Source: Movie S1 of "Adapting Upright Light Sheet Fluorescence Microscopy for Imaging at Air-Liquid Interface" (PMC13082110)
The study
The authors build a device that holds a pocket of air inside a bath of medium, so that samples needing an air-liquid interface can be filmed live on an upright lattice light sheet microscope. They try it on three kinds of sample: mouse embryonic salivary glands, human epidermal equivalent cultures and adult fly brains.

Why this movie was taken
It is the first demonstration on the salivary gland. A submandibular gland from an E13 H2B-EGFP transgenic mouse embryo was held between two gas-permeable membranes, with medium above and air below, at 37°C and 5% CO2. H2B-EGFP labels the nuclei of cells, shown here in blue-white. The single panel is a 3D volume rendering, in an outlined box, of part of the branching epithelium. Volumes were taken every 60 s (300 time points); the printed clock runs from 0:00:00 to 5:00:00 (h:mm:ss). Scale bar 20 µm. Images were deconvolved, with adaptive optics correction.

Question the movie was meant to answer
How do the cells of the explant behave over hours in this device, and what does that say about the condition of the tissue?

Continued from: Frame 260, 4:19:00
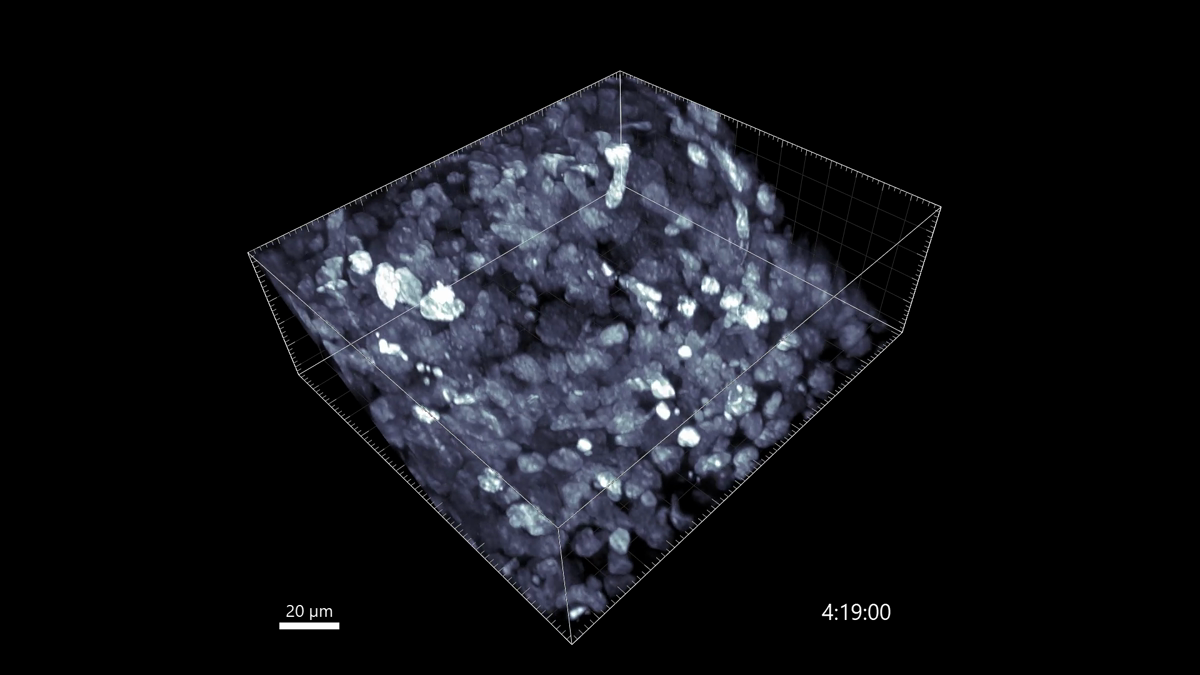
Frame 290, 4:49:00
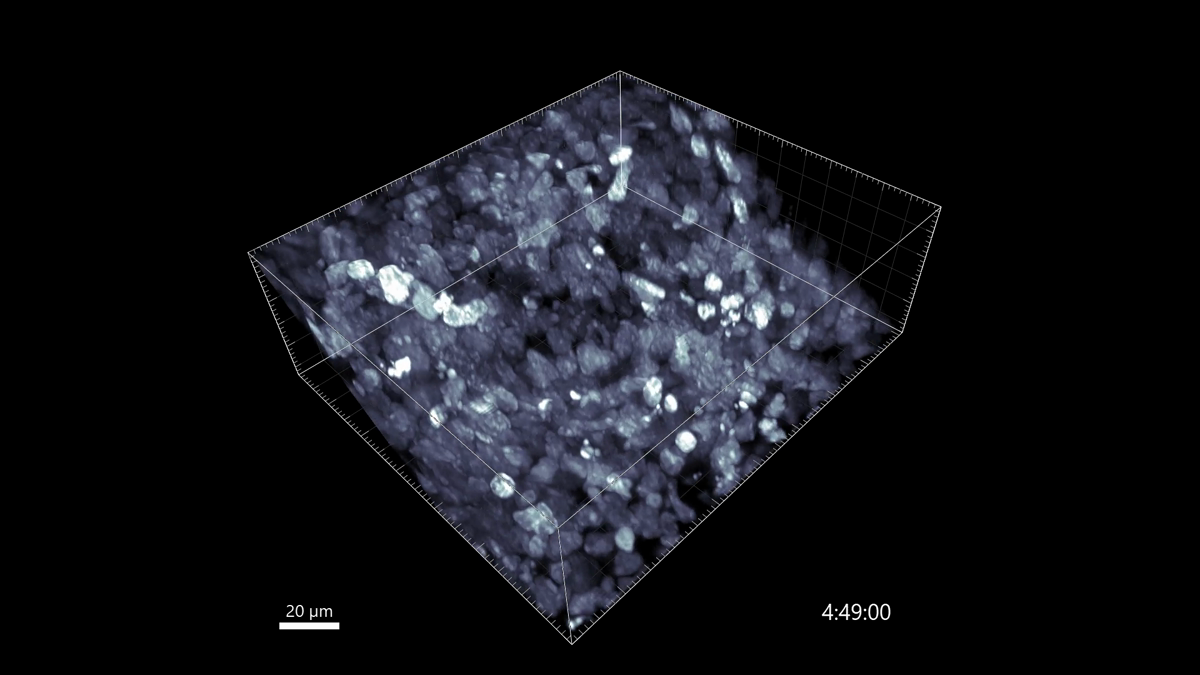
Cell death in the explant now looks more widespread, though still patchy. The nucleus beyond the compact one that turned into a ball of bright lumps now comes apart: between about 4:27 and 4:40 it yields several separate small spheres, the most complete sequence of condensation and fragmentation so far and good evidence of apoptosis. Farther inward, among the bright nuclei on that side, larger bodies give way between 4:39 and 4:49 to a cluster of small, unequal spheres, although cells crossing there make it hard to trace one parent nucleus. The side-margin beads thin out and dim, which could be clearance or drift in depth, and a compact sphere nearer the front shows small pieces beside it at 4:47–4:49.

Inward of the compact nucleus, the larger piece becomes a round, mottled, whole nucleus by 4:34 and persists beside the small body. It is probably a living cell touching a dead remnant, possibly a phagocyte.

At the loose edge, a lumpy bright nucleus opens by 4:43 into a ring of clumps about 9 µm across. It resembles both prometaphase and a fragmenting nucleus, and no chromosomes separate.

The compact nucleus is still single after nearly five hours, so ongoing apoptosis is unlikely there. Most surrounding nuclei remain intact. Local injury, light exposure or normal turnover could explain the deaths; without a control, the movie cannot say which.

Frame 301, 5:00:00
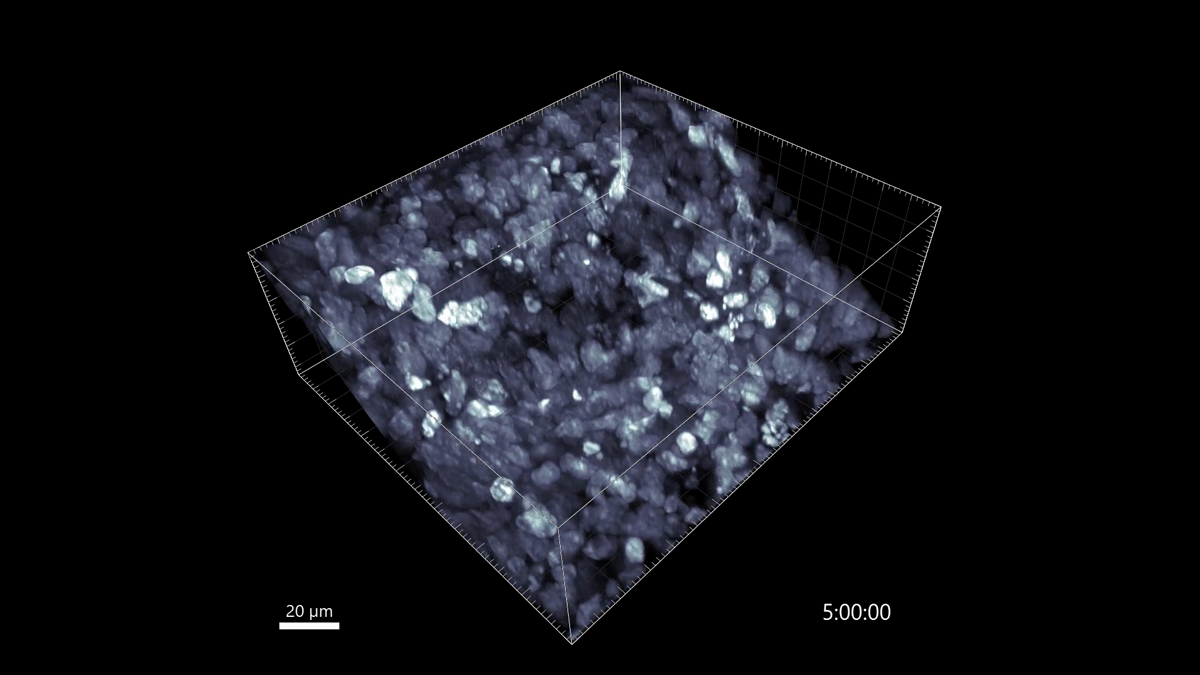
The explant ends its five hours with dying nuclei and highly mobile cells in a mostly intact tissue. At the loose edge, the ring of clumps looks compact at 4:49, reopens by 4:53 and is still a cluster of rounded lumps about 9–10 µm across at 5:00. Holding together for over 15 minutes while turning is how the ring of chromosomes in the earlier dividing cell behaved, but dying nuclei lie close by, so prometaphase and apoptotic fragmentation both remain open without separation or dispersal.

Inward of the compact nucleus, the small body dims and loses its round outline against the mottled nucleus. This favours a neighbour handling or engulfing a remnant, although overlap could mimic it. Nearby, a kidney-shaped nucleus seen at 4:52–4:53 rounds up and stays almost in place through 4:55, whereas a slender one is about 23 µm away at 4:56. One cell would have had to cover that in a single minute after barely moving, so two different cells are likelier.

The pieces nearer the front look like one small body again from 4:53, so break-up there is not established. Overall, the tissue still contains motile cells and mostly whole nuclei, and no bud has visibly split; division was clear in the first hour, but I see no further chromosome separation here.

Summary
The salivary bud is a packed epithelium wrapped by flatter cells in looser mesenchyme, and it normally grows by cell rearrangement, division and clefting. H2B-EGFP shows only its nuclei. In the first 90 minutes the architecture held, margin nuclei squeezed and crawled, and three nuclei in packed tissue condensed their chromosomes. One of them can be followed through mitosis: threads at 0:26, a ring at 0:32–0:48, two chromosome sets separating at 0:52–0:57, and two small daughter nuclei by 1:04. The other two (ring at 0:13–0:23; rods at 1:13–1:14) probably left mitosis with the sister hidden. A side-margin nucleus bent into a crescent by about 0:48 and straightened, whole, by 1:52, fitting reversible squeezing. The field jumped at 1:28, 2:32 and 2:34, which breaks cell tracking, and about a fifth of all volumes repeat the one before, so the real sampling is coarser than one minute. A beaded nucleus appeared at the side margin by 2:39–2:44 and dispersed by 3:14, and another went from lumps to separate spheres between 4:10 and 4:40; both support apoptosis. From about 3:30, bright fast-moving nuclei became common. By 5:00 compact bright bodies were more numerous than at 0:00, nuclei looked rounder and the curved outer layers were less distinct, although a change in imaged depth could contribute. No bud visibly split.

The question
The movie answers partly. Cells in the device stay motile for hours, and most nuclei remain whole at 5:00. At least one cell finishes nuclear division (0:52–1:04), and two more probably do so in the first two hours. No further chromosome separation was identified after that. Apoptosis is well supported at the side margin (2:44–3:14) and beyond the compact nucleus (4:10–4:40), with further deaths likely. The explant is therefore alive and active, with local deterioration or turnover that increases in the second half. The movie cannot show normal growth or branching, nor whether air, light, mounting or dissection caused the deaths: it has no control, viability dye or membrane marker, and depth jumps hide or expose cells.

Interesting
1. Fast cells appear mainly late. A bright, shape-changing nucleus can be placed at each minute from 3:36 to 3:46, moving about 11–15 µm/min in projection, and at 3:43–3:45 two are present together. Such brief bright nuclei were about five times as frequent per volume or more after 3:30 as between 0:30 and 2:30. They are probably leukocytes, perhaps drawn by dying cells. Yolk-sac-derived macrophages already populate embryonic tissues by E12.5 (PMC5758709), but this speed would also suit neutrophils, which outpace most immune cells (PMC9038224). I am fairly confident that the cells are fast, not of their identity. Csf1r and Ly6G reporters would test it, and depletion would show whether remnants then persist longer.

2. The compact, bright nucleus beside the gap stays single and mostly round for nearly five hours while its neighbours change. It could be a pyknotic remnant awaiting clearance or a quiescent, high-expressing cell. I am confident it does not divide or fragment, but not of its state. Annexin V and a caspase-3 reporter, with a DNA dye to normalise EGFP, would help.

3. Nuclei curve around a dark space in the core (2:34–2:44), which could be an early lumen, a vessel or cells with little reporter. Confidence is low. ZO-1 or aPKC, PECAM1 and E-cadherin staining of the same explant would distinguish these.

